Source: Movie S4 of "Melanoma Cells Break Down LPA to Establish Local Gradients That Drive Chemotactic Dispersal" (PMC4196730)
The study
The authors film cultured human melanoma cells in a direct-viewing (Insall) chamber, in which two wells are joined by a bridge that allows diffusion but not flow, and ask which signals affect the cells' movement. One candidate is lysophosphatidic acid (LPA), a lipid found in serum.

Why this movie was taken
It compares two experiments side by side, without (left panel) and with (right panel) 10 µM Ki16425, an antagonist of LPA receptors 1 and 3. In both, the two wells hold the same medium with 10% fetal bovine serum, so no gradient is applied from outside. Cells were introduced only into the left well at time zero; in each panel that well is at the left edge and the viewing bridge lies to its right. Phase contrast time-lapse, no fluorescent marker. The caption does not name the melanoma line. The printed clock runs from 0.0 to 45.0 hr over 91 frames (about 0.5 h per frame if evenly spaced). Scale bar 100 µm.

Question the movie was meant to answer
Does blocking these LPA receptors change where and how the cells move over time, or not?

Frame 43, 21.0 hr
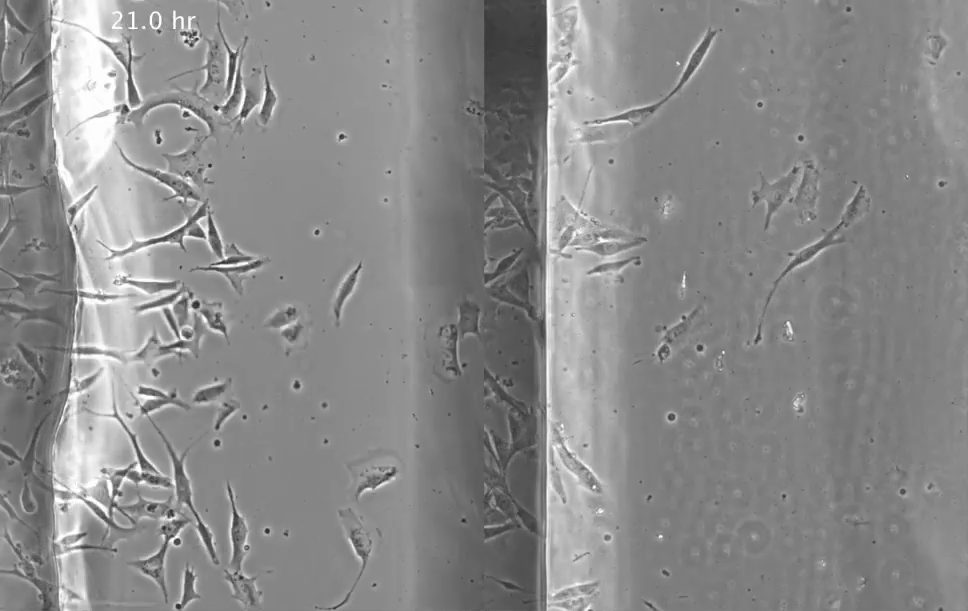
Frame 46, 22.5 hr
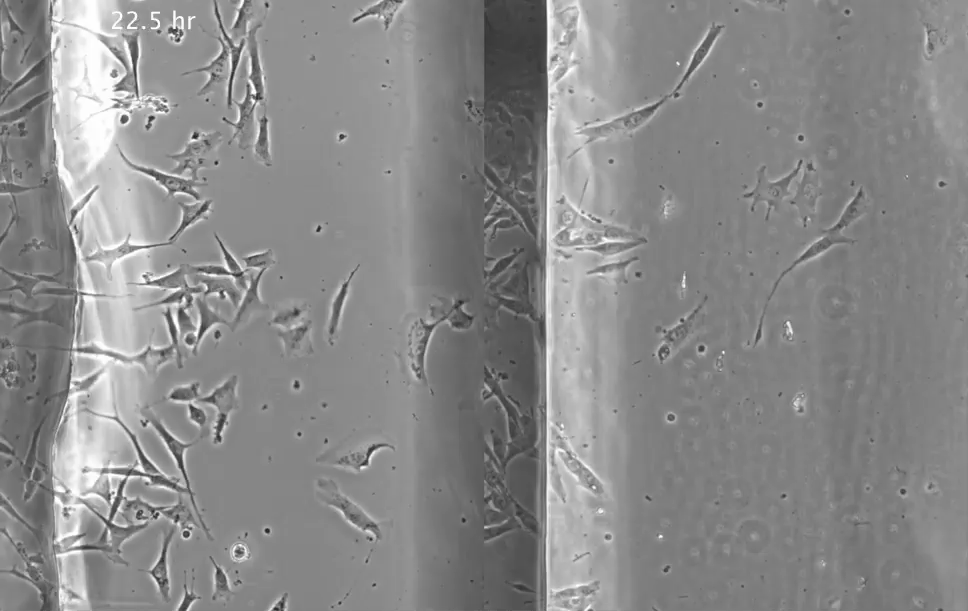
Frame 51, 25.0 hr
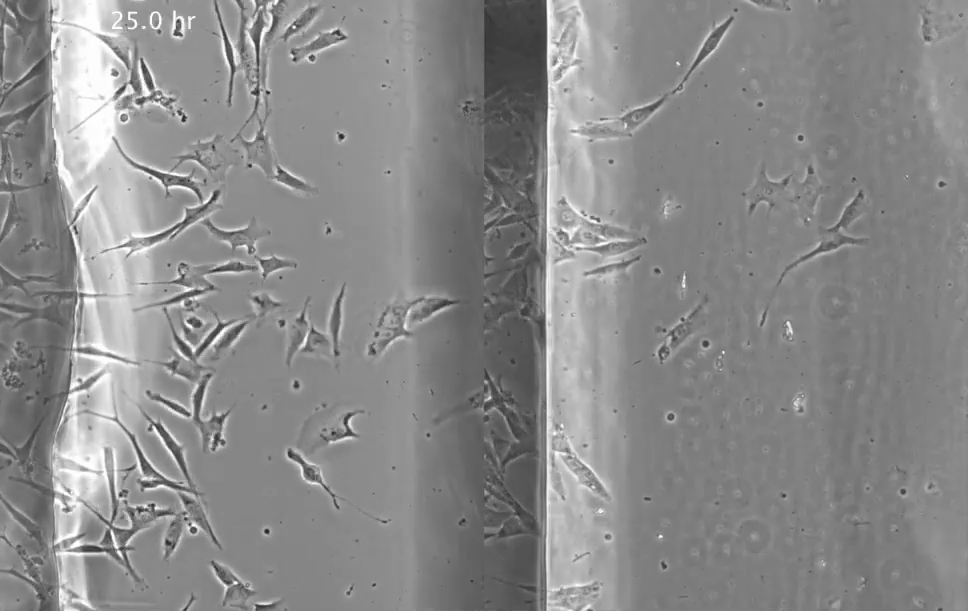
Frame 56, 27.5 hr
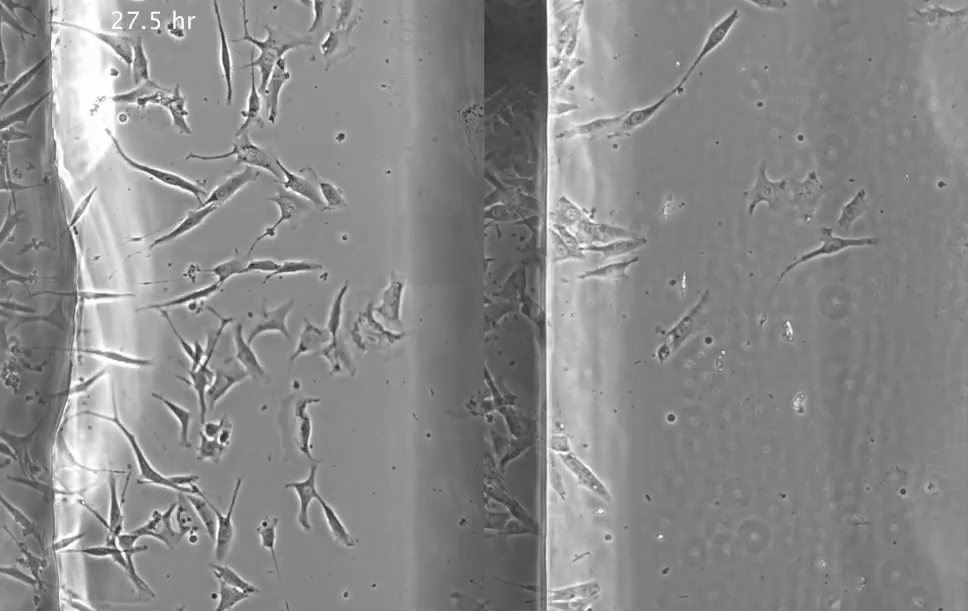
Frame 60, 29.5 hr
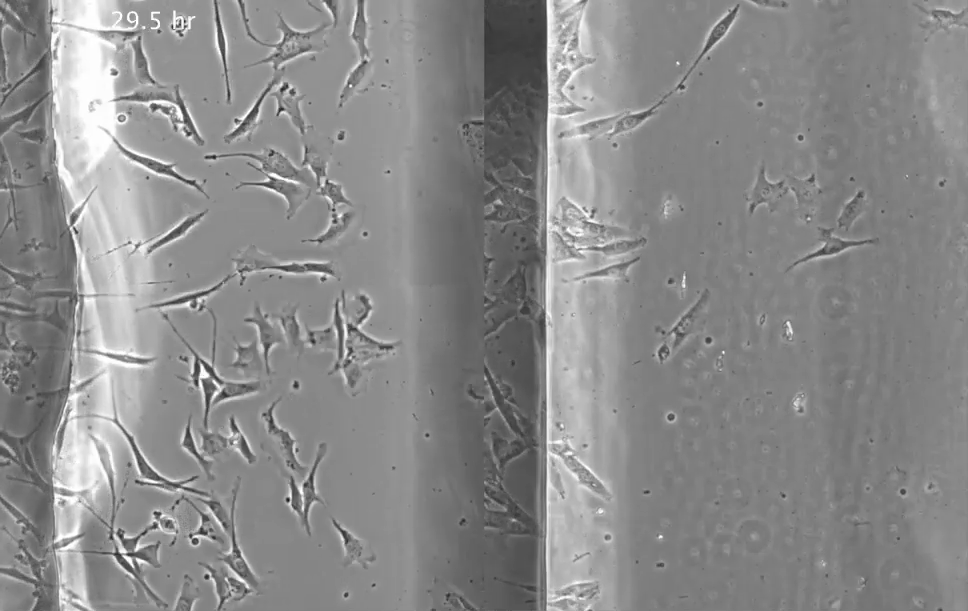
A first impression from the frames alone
The crowd travels as a band and leaves thinner ground, but with a fixed set of stragglers behind it. Seen: the densest zone moves to about 250 µm from the edge while near-well ground thins to long spindles. Established: a self-made gradient can give a travelling band with a wake, because cells behind it sit in depleted, flat attractant. Inference: the stragglers are the informative part, since they stay elongated and attached but hardly leave. They may be cells stranded in the depleted zone, less responsive cells, or cells tethered by their rears. Contact-driven dispersal predicts a smoother profile and no special straggler class.

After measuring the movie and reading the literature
Melanoma crowd moves on, leaving stragglers behind
Untreated melanoma cells cross the bridge as a dense travelling band over thinner ground, and in 4 of 6 stretched cells picked behind it the cell body slides back and forth while at least one end of the cell stays put or nearly so.

What is missing comes first. No LPA was measured or added in this chamber, division was not corrected for, and I did not measure whether cells inside the band shuttle. The cause is therefore inferred.

What is seen: the untreated cells travel as a band. Peak coverage moves from about 55 to 250 µm from the well edge between frames 31 and 90, while ground already crossed falls from about 0.65 to 0.40 coverage. Over eight strips the wake is thinner than the band in 0% of resamples at frames 38-42, 31% at 58-62, 98% at 74-78 and 99.8% at 87-91, so the contrast is firm only late. Drift is negligible. Band and wake repeat in 2 of 2 comparable movies, S1 and S3.

The first reader would have been refuted if wake cells moved as fast and as outward as band cells. On average they do not: at frames 78-91 outward velocity is about -0.1 µm/h in the wake and 1.0-1.2 in the band, speed 0.9-1.8 against 3.0-4.0. These are relative optical-flow values, and one of eight band strips has almost no outward movement.

Of six stragglers picked by eye, the cell body moves to and fro in four; one stays put and one is unreadable. Only cell A is clean. It was in the band, then lagged with its rear tip fixed while it stretched. Several results cut against 'a fixed set that hardly leaves': A's body ended 76 µm further out, one end of E drifted about 40 µm, and only A was traced from the band. In S1 several wake spindles simply stay still.

The best explanation is the paper's: cells deplete LPA, follow the gradient they make, and leave flat, depleted ground. It explains lost heading, but not lost travel, since drug-treated cells elsewhere in the paper keep normal track lengths. S3, with an imposed gradient, also leaves a wake, so the pattern is not specific to a self-made one. A few cells ahead of the band move inward, which a simple gradient does not predict. Rear attachment and slowing with time probably contribute; an unresponsive subclass is not excluded.

The source shows band images in Fig 1G but, in what I read, no profile or stragglers; Figures S2 and S3 were not opened. Tweedy 2016's abstract already states a denser directed leading group with undirected cells behind. Oscillatory melanoma cells are known on post arrays (opened). What remains is a small observation: body shuttling in four of six chosen wake cells in one movie.

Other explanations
1. Tethering by an unretracted rear. FOR: A's rear is fixed for about 30 h while the cell lengthens; C and C2 are rooted at the well edge, so 3 of 6. AGAINST: does not make a band; E's end moves. Causal role untested. Likely contributor (about 60%).

2. Fixed less-responsive subclass. Not excluded. AGAINST: A (1 of 6 traced back) was in the band first; speed changes gradually with distance. About 20%.

3. General decline with time (nutrients, light, ageing). FOR: band speed falls 5.1 to 4.0 µm/h and cells at every position slow. AGAINST: at the same hour band cells move about two to three times faster. Contributor, about 35%.

4. Loss of neighbours. AGAINST: sparse cells ahead of the band move at about 5-7 µm/h at frames 39-65; but they are few and measured earlier than the wake. About 10%.

5. Contact-driven dispersal. AGAINST: predicts a smoother profile; the paper's contact analysis (text) finds similar paths with and without contact. About 5%.

6. Artefact. Drift excluded. Margin up to 17% saturated, but the result holds beyond it and repeats in S1 and S3. About 2%.

7. Dying stragglers. AGAINST: bodies of 4 of 6 move tens of µm without rounding. B is not covered.

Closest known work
Nearest opened for the band: PMC4196730 (source). Same assay and LPA depletion model, band visible in Fig 1G. Left over: measured profile, wake speed and heading, straggler behaviour.

Nearest opened for shuttling: PMC5436877 (passages). 1205Lu and SBcl2 melanoma cells on fibronectin-coated post arrays are persistent, random or oscillatory, the last with two end lamellipodia out of phase. Same: front-back switching in melanoma cells. Differs: guiding topography; the passages describe no band or wake, nor a body sliding along a stretched cell. Left over: only where it happens, in 4 of 6 chosen wake cells.

Nearest overall, abstract only: PMC4794234 (Tweedy 2016): self-generated gradients give a denser, highly directed leading group with undirected cells behind. This already covers the main finding in kind; I did not read whether it describes stragglers.

PMC5665449 (LPP3 in melanoma, abstract only): the cells' self-made LPA gradient and its enzyme; stragglers not mentioned in the abstract.

PMC13692773 (title and references only): correction to Ferguson 2016, which models Dictyostelium and melanoma movement and may cover related data; not opened.

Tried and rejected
First segmentation overfilled cells at compression keyframes; replaced by fine-scale texture and three-frame averages. Stragglers as motionless: rejected for 4 of 6, kept for B, unreadable for V. Stragglers as making no headway: rejected for A, which gained 76 µm. A fully fixed outline: rejected for E. A's body jump as two cells swapping: rejected frame by frame. Drug panel as a phenocopy of the wake: flow 1.0-1.7 µm/h with almost no outward bias resembles the wake, but the mask includes fixed debris and patterned background and late cells look unhealthy, so not used. S3 persistence ahead of the band (0.9 and above) reflects static background and was not used.

